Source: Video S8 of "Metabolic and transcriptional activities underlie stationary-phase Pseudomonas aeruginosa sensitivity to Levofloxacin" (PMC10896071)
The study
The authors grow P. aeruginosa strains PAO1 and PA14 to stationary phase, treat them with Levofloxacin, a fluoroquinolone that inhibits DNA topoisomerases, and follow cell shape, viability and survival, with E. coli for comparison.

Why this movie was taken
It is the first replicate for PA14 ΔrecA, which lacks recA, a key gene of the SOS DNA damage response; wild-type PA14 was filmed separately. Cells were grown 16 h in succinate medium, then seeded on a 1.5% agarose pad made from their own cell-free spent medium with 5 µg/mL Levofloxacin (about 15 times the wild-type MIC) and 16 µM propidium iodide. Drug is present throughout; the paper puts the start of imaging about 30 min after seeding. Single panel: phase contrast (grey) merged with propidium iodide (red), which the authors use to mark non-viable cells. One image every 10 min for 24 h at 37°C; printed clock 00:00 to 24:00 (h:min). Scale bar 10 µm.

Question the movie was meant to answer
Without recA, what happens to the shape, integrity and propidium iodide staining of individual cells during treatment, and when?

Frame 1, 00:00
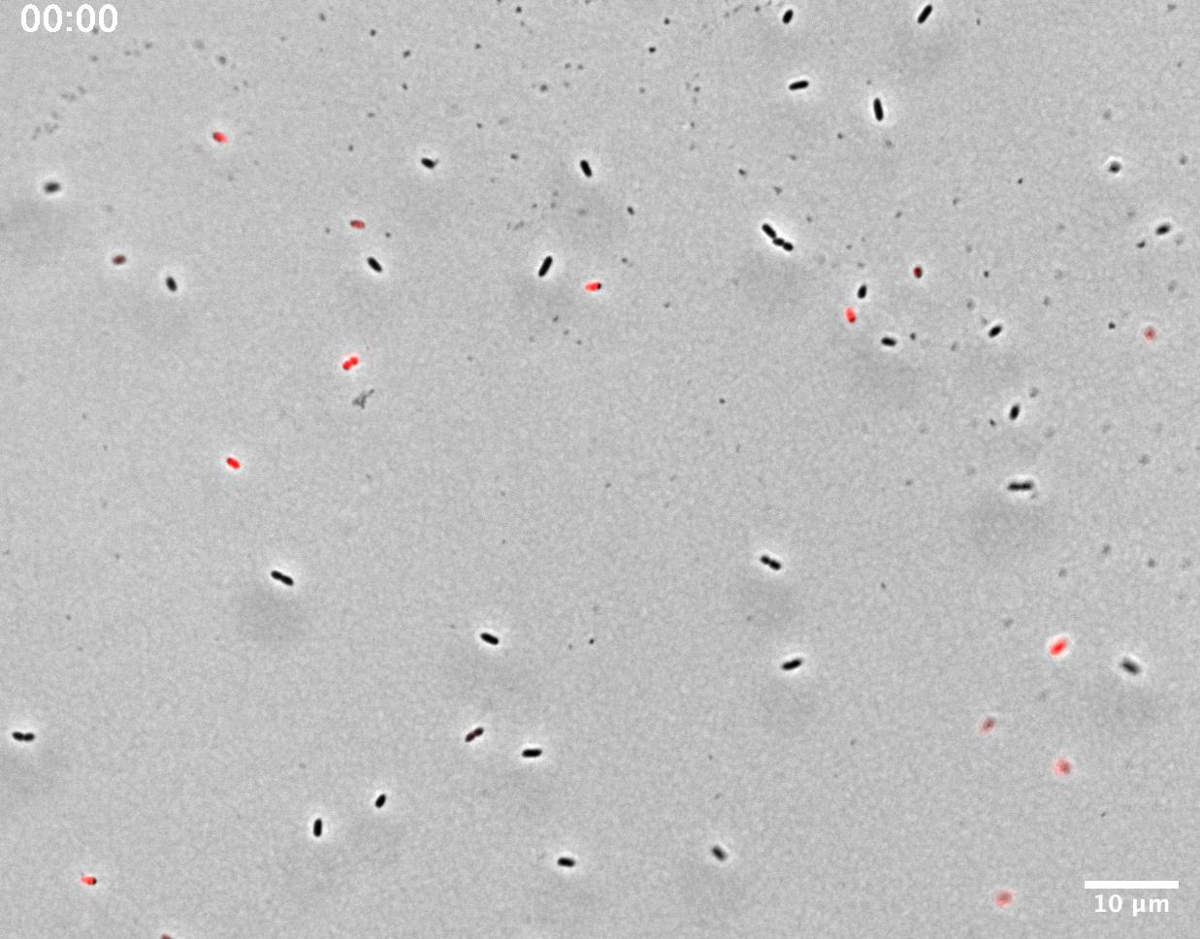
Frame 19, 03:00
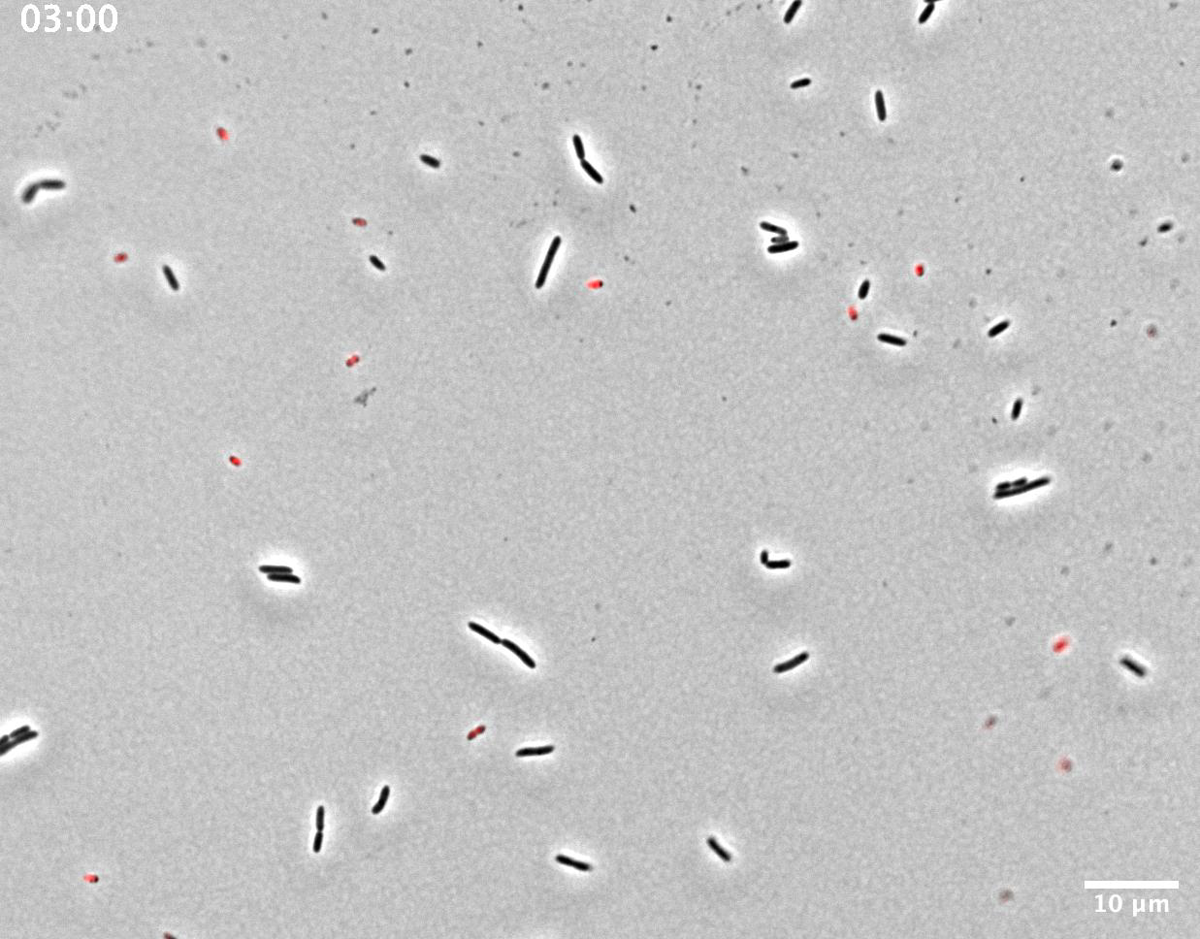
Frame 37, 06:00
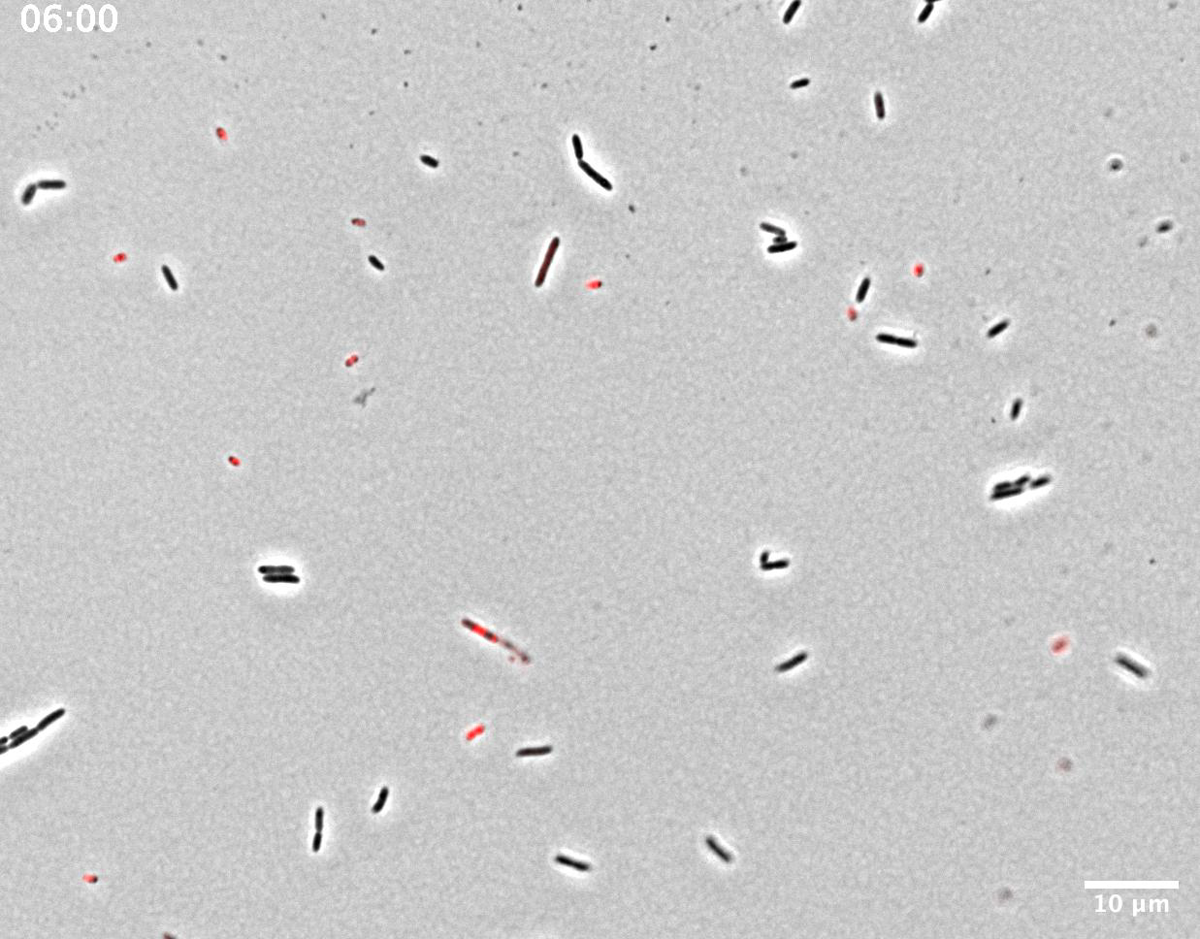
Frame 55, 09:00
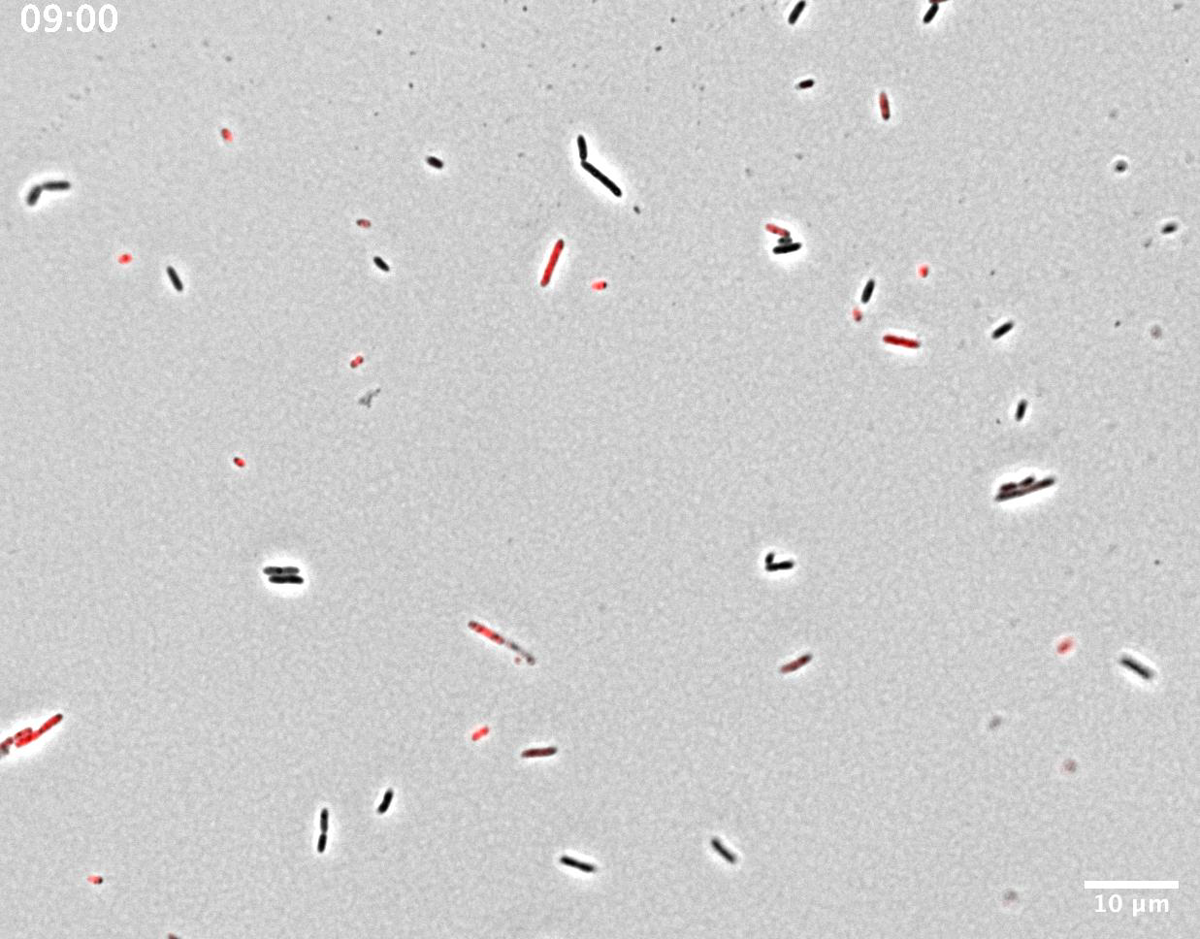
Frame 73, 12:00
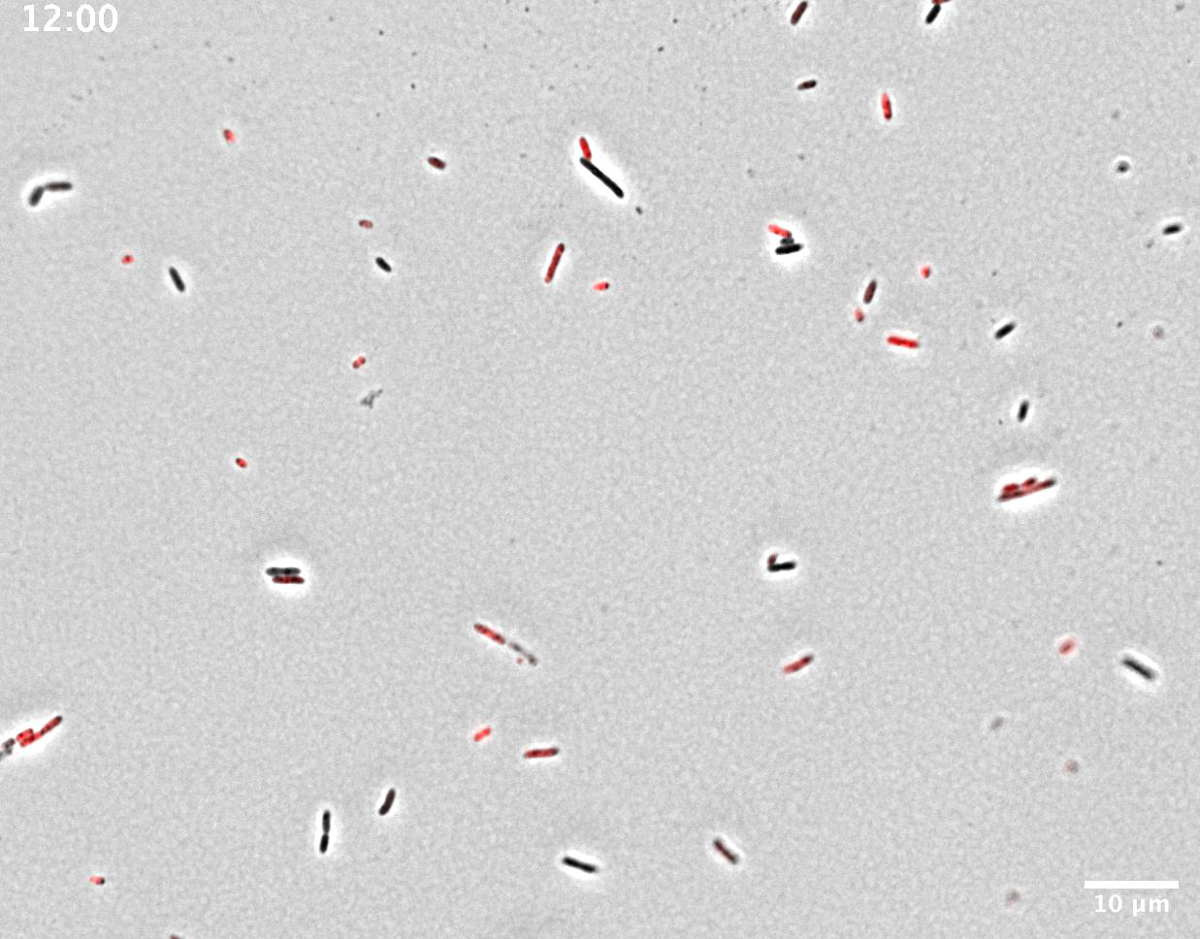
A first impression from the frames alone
Cytoplasm shrinks from the poles for two hours, then refills just before the membrane leaks. Seen (measured in the notes): from about 03:20 the dense cytoplasm retracts from 5.7 to 4.4 µm inside an outline that mostly keeps its length. At 05:30 the polar gaps refill and the cell pales, and propidium iodide enters from 05:40. Known: plasmolysis needs a tight inner membrane and net loss of water or solutes, and the pad is not reported to change osmolarity. Inference: this cell may lose ions or solutes through a selective leak well before the membrane admits a dye, giving a warning stage of about two hours. It is clear in only one cell.

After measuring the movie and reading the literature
Some dying bacteria shrink inside, then suddenly refill
In a minority of antibiotic-treated Pseudomonas cells, mostly ones lacking the DNA-repair gene recA, the cell interior slowly pulls away from part of its envelope with little or no visible death dye inside, then fills the envelope again within ten minutes, usually as or shortly before the dye appears.

The cause is untested: no movie carries a periplasmic, potassium or voltage marker, there is no untreated pad, and red sits at a display floor in four of five movies. What follows about mechanism is inference.

The observation itself is real. The rod elongates to 5.6 um and stops; from 03:30 its dark interior withdraws, first from one pole and then the other, inside a halo that stays put. Dense length falls from 5.43 to 4.19 um by 05:20. One frame later it is 5.27 um and paler, and PI is first detectable in that same frame, not the next.

It is not one cell. I accepted 11 such events in five movies: three here, six in the second PA14 recA-mutant replicate, one in PAO1 lacking recA and one mid-cell gap in wild-type PA14, with none in the other wild-type PA14 movie. The clearest keeps a polar gap for more than eight hours and then regains 1.4 um in one interval, with PI about 50 min later. It is a minority route: 3 of 20 regions that became PI-positive here, 6 of 26 in the replicate and 1 of 23 in PAO1 recA-mutants.

PI appeared at or after refill in 8 of 10 interpretable events. One cell clearly stained before refill and another did so at one threshold; the wild-type trace is contaminated by red neighbours. Selection partly used later PI, so this order needs a blind recount.

The best reading is plasmolysis through loss of turgor while PI is largely excluded, ended by a larger inner-membrane failure that lets contents spread back. Unchanged neighbours and different times argue against focus or a field-wide osmotic change; slow membrane shrinkage in spent medium is not excluded.

The paper's text, Figs 2 and 3 and supplement text describe only lengthening, lysis and PI status. Wong and colleagues (PMC8055701) already showed that ciprofloxacin makes E. coli cytoplasm condense and retract with loss of potassium and turgor, so the kind of event and its likely mechanism are known. Theirs took about a minute, admitted SYTOX Blue during condensation and was described as irreversible. What remains new is a slow version in stationary-phase P. aeruginosa, seen without recA, that ends in one-step refilling at or before visible dye in most cases. I score it as a new case of a known kind.

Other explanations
1. Focus tilt or phase artefact (0.03). For: autofocus varies and S9 frames 17 and 93 and S6 frame 54 have simultaneous hits, which I discarded as jumps. Against: events occur at different times while neighbours stay unchanged.
2. Osmotic change of the pad, e.g. drying (0.1 as sole cause). For: gives plasmolysis; pad osmolarity was not measured. Against: cells and even poles start at different times and a neighbour keeps growing.
3. A septum with one emptying compartment (0.05). For: possible for gaps next to constrictions. Against: both poles of the target retract and the pale zone refills.
4. Inner-membrane shrinkage or metabolic collapse in spent medium, not drug-specific leakage (0.15). For: gradual over hours. Against: cells had just elongated. Untested without an untreated movie.
5. Active recovery (0.02). Against: PI appears afterwards in the accepted events.

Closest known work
Nearest opened: PMC8055701 (Wong et al. 2021, Nat Commun; checks, passages, not its supplements). Same: ciprofloxacin makes bacterial cytoplasm condense and retract from the envelope, shown as plasmolysis with inner-membrane and periplasm markers; potassium and turgor fall; elongation stops at condensation; the model is solute outflow through nanometre membrane defects. So the first reader's mechanism is already proposed there. Differs: mainly log-phase E. coli (also B. subtilis), with less condensation in stationary phase; condensation over about 1 min; SYTOX Blue rises during condensation with ciprofloxacin; described as irreversible, ending with the cytoplasm phase-light. What is left as new: slow onset in stationary-phase P. aeruginosa, occurrence without recA, and one-step refilling at or before visible PI. Different dyes (SYTOX Blue, PI) limit the comparison. In the passages read I found no recA test and no refill.
Abstract only, not opened: PMC12462666 (RecA/RecN DNA compaction after ciprofloxacin), PMC8145889 (TisB depolarisation under SOS). A lipid-asymmetry death pathway is recalled from memory; a check did not return it.

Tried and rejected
Whole-region dark-area jumps missed clustered cells; replaced by a pixel detector. The detector requires a refill, so gaps that never refill are missed, and I weighed later PI when choosing which hits to review, so the refill-to-PI order is partly selected. Not every PI-free hit was viewed. Rejected by eye: S8 frames 49 (595,180), 50 and 86; S4 frames 26, 35, 45, 83 and S3 frame 51 (lysis or displaced neighbours, including a spheroplast). Not counted: S4 frame 51 (ambiguous) and S9 frame 71 (weak). Main kymographs for frames 36 and 86 are mis-centred (only 0.05 um jump for frame 36), so frame 36 rests on images alone. The S6 dense-length values (0.74 peak, 1.04 before refill, 1.17 after) do not show net shortening because of its lower contrast; that event rests on images and its kymograph.

